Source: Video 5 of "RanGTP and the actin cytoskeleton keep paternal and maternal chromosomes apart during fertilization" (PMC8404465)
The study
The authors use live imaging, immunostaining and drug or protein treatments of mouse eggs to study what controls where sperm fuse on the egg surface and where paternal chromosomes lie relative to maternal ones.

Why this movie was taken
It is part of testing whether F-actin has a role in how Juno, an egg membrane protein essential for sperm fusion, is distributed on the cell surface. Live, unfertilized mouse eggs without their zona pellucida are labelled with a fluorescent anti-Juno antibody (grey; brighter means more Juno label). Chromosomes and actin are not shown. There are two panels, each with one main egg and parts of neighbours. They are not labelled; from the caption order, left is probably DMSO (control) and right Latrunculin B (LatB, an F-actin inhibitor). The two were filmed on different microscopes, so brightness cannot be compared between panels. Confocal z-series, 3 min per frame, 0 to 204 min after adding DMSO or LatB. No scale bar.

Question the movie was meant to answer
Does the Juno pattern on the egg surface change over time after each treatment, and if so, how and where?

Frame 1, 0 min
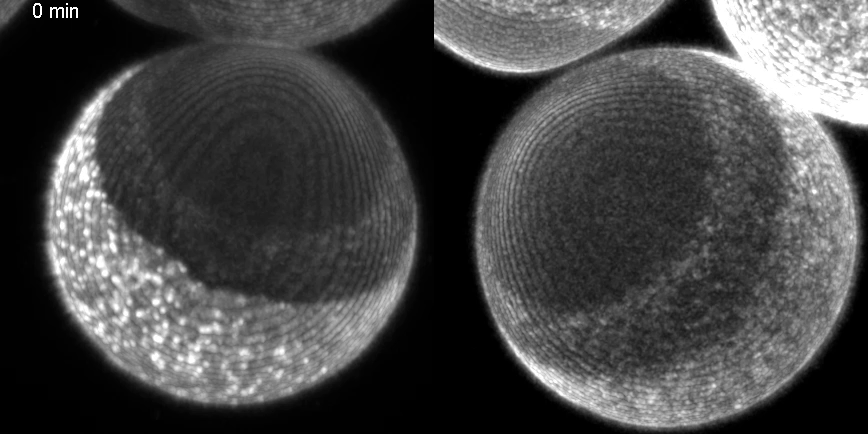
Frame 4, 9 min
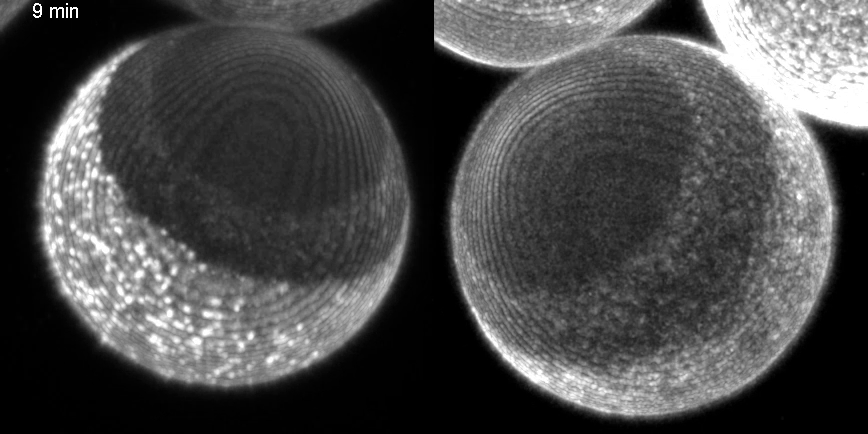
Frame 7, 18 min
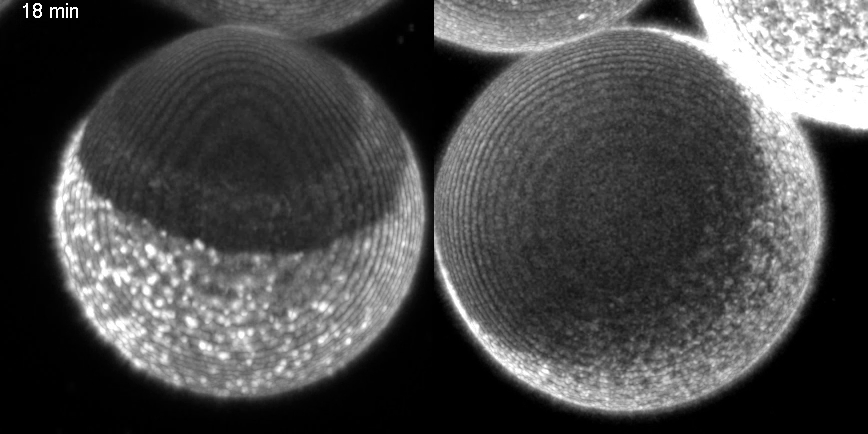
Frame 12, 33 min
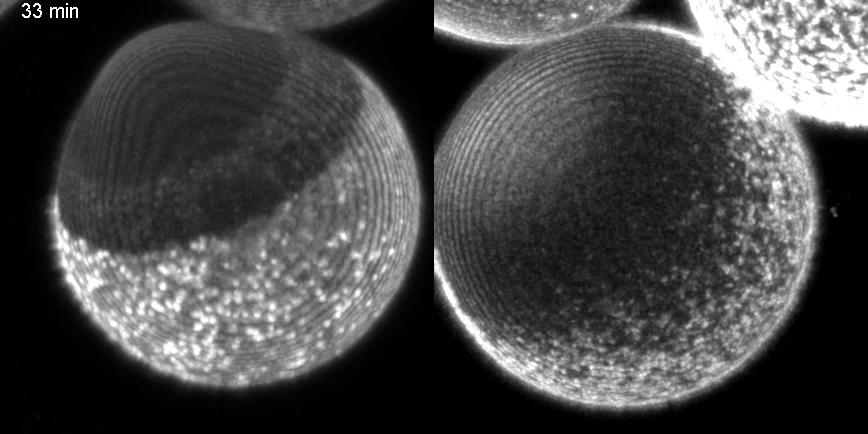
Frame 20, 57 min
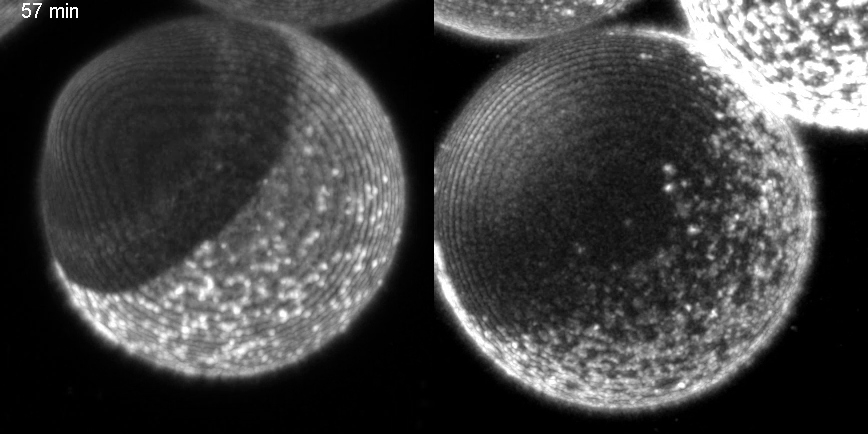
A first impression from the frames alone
Losing actin turnover seems to increase the Juno contrast between domains instead of evening it out. Seen: at the start the poor domain is granular grey and grades smoothly into the rich side. By about 33 to 57 min the core is nearly black, and the rich side has brighter clumps with dark gaps. So over the main period of clumping the core seems to lose label while the clumps gain it. Established: simple release of a diffusion barrier should make a GPI-anchored protein more even. Inference: LatB may allow condensation that drains sparse Juno from the core and gaps into clumps, so polarity may be actively sharpened by aggregation and not merely preserved. Antibody cross-linking, late antibody binding or focus could contribute.

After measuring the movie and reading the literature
Without actin, Juno clumps and contrast rises
In the one mouse egg that could be measured after actin was blocked, the Juno label gathered into clumps with darker gaps and much of the Juno-poor zone darkened, so the egg became more uneven, but there is no clear sign that label moved from the poor side into the rich side.

The tests that would settle this could not be run: raw z-stacks, both treatments on one microscope, a Fab or membrane dye, and marked chromosomes. What follows rests on one measurable LatB egg and one DMSO egg.

The first reader saw that losing actin makes the Juno pattern more uneven, and in this egg that is so. The ratio of bright to dark regions goes from 2.5 at 15 min to 4.4 at 57 min and 5.5 at 204 min; in the DMSO egg it drifts from 4.3 to 3.6. The darkest patch falls from 46 to 24 between 12 and 57 min, while DMSO is back at its starting value at 57 min. Within the sampled rich area the gaps darken and the clumps brighten, and a saturated neighbouring LatB egg also gains darker gaps, making two of two.

The proposed cause, core label draining into the clumps, is neither shown nor excluded. The sampled rich mean is nearly constant (105 to 108), but this hides opposite changes: of 15 sectors, six gain, six lose and three stay within 5%, and all five outermost sectors gain about 7-13% while the band darkens. Local coarsening needs no import; a modest import would also fit.

The poor domain does not darken as one. A band falls to about 32 while an upper-left patch rises to 101 at 42 min and fades to 41. I first read this as a split of the poor domain. A rotation search then counted against it: between frames 4 and 6 the best match is a roll of about 45 degrees, although the fit is weak, and well-behaved frame pairs give 3-7 degrees. The patch may therefore have rolled partly into view. After 15 min, when the best fit is a small rotation, the band still darkens and the patch still brightens, so some real change is likely. Haze and noise also contribute: early core grain is largely uncorrelated between frames.

The paper prints these features without describing them. Fig. 4A and 4C show clumps, gaps and a smooth cap in the poor domain of LatB eggs, and Fig. 4B this same egg. The text reports kept polarity, rapid FA loss and spots entering the former FA. Elsewhere, LatA slows one GPI-anchored protein, consistent with clustering, but disperses or spares others.

Verdict: contrast rises in 1 of 1 measurable LatB eggs, mainly with local clumping. Mechanism is untested, and the split poor domain is a weak lead.

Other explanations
1. Core label drains into rich-side clumps (first reader). For: the band loses about 15-20 units as all 5 outer rich sectors gain 7-13% by 39-57 min. Against: the sampled rich mean is nearly unchanged, 6 of 15 sectors fall, and another part of the poor domain brightens meanwhile. Not excluded. About 25%.

2. Rolling or z-shift. For: rotation fits of 36-59 degrees for frames 4 to 6, the NA/FA ring lost between frames 4 and 5, and a narrower right-hand rich area afterwards. It could bring the upper-left patch into view. Against: the pattern itself is changing, so the fit is weak (0.61); nothing inside the disc at 0 min was as dark as the later band; the patch brightens further after 15 min; spots are nearly static when it fades. About 45% for the patch's rise, 20% for the band.

3. Bleaching or internalisation. For: DMSO mean brightness falls by about a third by 204 min. Against: the LatB rich mean does not fall and the DMSO core is unchanged at 57 min. About 15% for the early darkening; plausible for late fading.

4. Haze, autofluorescence or projection noise. For: uncorrelated core grain; ring modulation in the patch stays at 8-9% of its mean, so base and rings rise together. Against: bright rich signal nearby did not fall. About 25%.

5. Antibody cross-linking permitted by LatB. The Alexa 647 antibody was applied live and washed. One DMSO egg with the label gains no contrast; no Fab control. About 30% as a contributor.

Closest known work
Nearest: PMC8404465 (source, opened). Same eggs, label and drug; it reports clumps or spots and preserved polarity. Left as new: only the measured rise in contrast in 1 egg, the darkening of part of the poor domain, and a possible split that it prints but does not describe.

Nearest in kind elsewhere: PMC7988330 (opened, passages): LatA slowed membrane-bound prion-GPI by FCS, which the authors relate to clustering, while GFP-GPI mobility was unchanged. Same: actin loss and a GPI-anchored protein. Differs: neuroblastoma cells, nanoscale mobility, no polar domains.

PMC11106487 (opened, passages): LatA reduces GFP-folate receptor clusters in CHO cells and spares apical MDCK clusters; the opposite result or none.

PMC10450504 (opened, passages): Juno and CD9 super-resolution on mouse eggs; no latrunculin in the passages returned.

PMC6879320 and PMC8963852: abstract openings only, not opened.

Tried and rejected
- Core/rich ratio as a test of drainage: it cannot show where label went, so sector means were used.
- My first claim that the rich area is simply flat: narrowed after 15 sectors showed opposite changes.
- My first inference that the egg rolled only about 13 degrees and that the patch lies over the chromosomes: withdrawn after the rotation search.
- Limb brightness as a test for a hidden cap at 0 min: upper-left limb 123-148 against 140-171 in much of the rich rim; not decisive.
- Absolute LatB against DMSO brightness: different microscopes, not used.
- Tracking granules in early frames: correlation too low.
- Upper-left neighbour: excluded for drifting edges. Upper-right neighbour: saturated, gaps only.
- Video 3 as control: unsuitable field and length.
- First script failed on an import.

